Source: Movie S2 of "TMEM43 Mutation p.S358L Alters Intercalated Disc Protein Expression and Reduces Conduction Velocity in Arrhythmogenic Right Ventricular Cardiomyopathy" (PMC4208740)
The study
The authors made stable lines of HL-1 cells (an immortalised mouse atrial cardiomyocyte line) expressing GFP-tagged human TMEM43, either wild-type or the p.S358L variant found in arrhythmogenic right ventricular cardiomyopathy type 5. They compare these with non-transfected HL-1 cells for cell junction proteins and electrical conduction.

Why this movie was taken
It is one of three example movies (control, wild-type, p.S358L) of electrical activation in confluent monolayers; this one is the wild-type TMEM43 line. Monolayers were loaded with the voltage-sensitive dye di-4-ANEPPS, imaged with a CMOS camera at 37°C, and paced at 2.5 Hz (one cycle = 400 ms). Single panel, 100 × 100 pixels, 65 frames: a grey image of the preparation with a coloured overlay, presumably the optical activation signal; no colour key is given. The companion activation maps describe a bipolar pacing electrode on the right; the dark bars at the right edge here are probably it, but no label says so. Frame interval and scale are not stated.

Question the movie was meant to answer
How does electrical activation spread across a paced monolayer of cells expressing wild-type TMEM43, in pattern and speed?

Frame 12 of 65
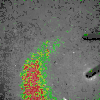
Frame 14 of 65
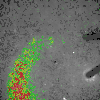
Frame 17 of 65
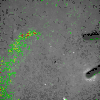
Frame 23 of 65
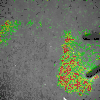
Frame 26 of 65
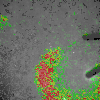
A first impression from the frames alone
The two alternating regions may lock each other in opposite phase through late activation and block. Seen: on beat 1, cells nearly level with the upper electrode and outward of the strip light late (about frames 13-15). The strip fires about 8-9 frames later (frames 22-23) and sends nothing outward. On that beat the limb fails, and on beat 3 it conducts again; beats 3 and 4 repeat the sequence. Inference: late limb firing on odd beats could leave the strip's neighbours refractory on even beats, so the strip's current is blocked. The skipped limb then recovers in time for the next odd beat, and the strip fired on the even beat is still refractory on the odd one. This would be a self-maintaining spatial loop of period two. Two independent 2:1 regions could also fall in opposite phase by chance about half the time, so phase alone does not prove interaction.

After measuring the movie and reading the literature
Two neighbouring heart-cell patches fire on opposite beats
In one sheet of paced heart-muscle cells, most of the sheet fires on every beat, but two touching patches fire only on every second beat and take turns; the movie cannot show whether they hold each other in that alternation.

When heart cells are paced faster than some can recover, those cells drop every other beat. The wild-type TMEM43 movie shows this, although the Methods say pacing was chosen and monitored to ensure 1:1 capture.

The tests that would settle the first reader's mechanism (an omitted stimulus, a restart of pacing, local recovery times) cannot be run on this movie. What follows is seen in one dish, in two of two beat pairs; the cause is untested.

The central sheet fires on four of four beats. About a fifth of the active area (1,641 of 7,414 pixels) follows alternate beats. It forms two touching regions: a strip beside the upper electrode, peaking at frames 23 and 55, and the upper limb of the wave, whose tip peaks at frames 15 and 47. The pattern is too large, local and repeatable for noise. It was not fully settled: cells below the strip fired on beat 1 but not beat 3.

Do the regions lock each other? At their border the limb fires about 10 frames, or 250 ms, before the strip, so its cells could be refractory when the strip fires. That half of the loop is plausible. The other half is weaker. The limb's wave returns about 550 ms after the strip fired and barely enters it. That requires very long refractoriness in the strip, or poor coupling, which would remove the need for mutual control. Each region's own 2:1 response needs no partner.

A generic, unfitted tissue model gave mixed answers. With ordinary coupling, 22 of 25 runs were in phase and none opposite. With a gap, 6 of 20 were opposite, but 9 were in phase and 5 irregular, and the opposite ones needed a staggered start. That counts against independence as well. With slow conduction, 23 coupled runs gave 2 clearly opposite, also opposite with the gap, and 4 in phase; 17 were unclassified. At one setting, 2 of 3 coupled runs ended opposite where the gap controls did not give a 2:1 strip. Locking is possible, not shown.

The control movie has one main activation and the mutant about two cycles, so neither tests it.

Figure S4B plots a trace of the pattern, in one cycle and without comment. Local 2:1 regions and out-of-phase alternans domains are known (PMC3630331; PMC4357036). What remains new is the opposite-beat pair in an HL-1 sheet. I put history-set, non-locking regions at 0.55 and mutual locking at about 0.2.

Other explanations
1. Mutual locking, as the first reader proposed (about 0.2). Untested directly.
FOR: limb-edge cells fired about 250 ms before the strip, so they could be refractory; the intervals fit the loop. In a slow-conduction model at one setting, 2 of 3 coupled runs ended in opposite phase, while the gap controls there gave a strip firing less often than 2:1.
AGAINST: the strip is little invaded about 550 ms after it fired, so the loop needs strip refractoriness between 550 and 800 ms, or a barrier. With ordinary coupling 22 of 25 model runs were in phase, 3 were unclassified (ending in phase on reading the sequences) and 0 were opposite. With slow conduction 23 coupled runs gave 2 clearly opposite, 4 in phase and 17 unclassified; the 2 clear cases were also opposite with the gap, so coupling was not what held them. Generic parameters, not fitted.

2. A fixed structural barrier at about x60-64 as the main cause of the border block (about 0.15).
FOR: block both ways at very different intervals; a thin unclassified seam in the phase map.
AGAINST: no line in the grey image; faint signals cross. A barrier does not by itself explain 2:1.

3. Stimulus alternation or fluctuating electrode capture (about 0.05).
FOR: the strip lies beside the upper electrode.
AGAINST: cells near the lower electrode keep 15.98-16.04 frame intervals, and it does not explain the limb's opposite phase.

4. Display artefact or noise (below 0.05).
AGAINST: regional, phase-specific, repeated, with neighbouring cells 1:1 in the same frames.

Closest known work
NEAREST: PMC3630331 (opened), canine ventricle. Same: opposite-phase alternans regions separated by nodal lines; a 2:1 sub-region in a 1:1 domain, producing "Gaskell alternans" at the border; sensitivity to stimulation history. Differs: whole tissue and action potential duration. LEFT AS NEW, within passages read: two touching regions of one HL-1 monolayer, each 2:1, firing on opposite beats. The locking mechanism is not left as new because it is untested.

PMC4357036 (opened): rabbit regional ischaemia; 2:1 intramural block beside normally conducting layers, with discordant upstroke alternans. Same: local 2:1 beside 1:1. Differs: ischaemia; no opposite-phase pair in passages read.

PMC3938655 (opened): HL-1 clones; the original line is electrically heterogeneous; pacing above 4 Hz slows conduction. Makes patchy recovery plausible; not the pattern.

PMC7417656 (opened): HL-1 monolayer mapping during arrhythmia; no such pattern in passages read.

PMC3877395 (not opened; abstract opening only): theory of discordant alternans from calcium; out-of-phase duration rather than presence or absence of firing.

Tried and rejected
- Repeated or spliced frames: none.
- Grey underlay as a recovery signal: dark pixels fall when the limb fires, but give no usable recovery time.
- Arrival-time alternation as the source of the limb's phase: boundary intervals 16.0, 16.5, 14.9 frames with one window but 16.0, 16.0, 15.5 with another; too inconsistent to use.
- Simulations: the first settings gave mainly 1:1; slower recovery with lower excitability gave 2:1. Many long-recovery runs gave 4:1, irregular or no strip response and say nothing about phase.
- My first draft counted the 2 clear opposite coupled runs in a check for locking; their gap controls were opposite too, so they do not support it. I also lowered the independent-regions reading from 0.65 to 0.55, because its opposite-phase model runs all needed a staggered start.
- Literature: nine searches before reporting; some returned mainly unrelated clinical or physics papers.

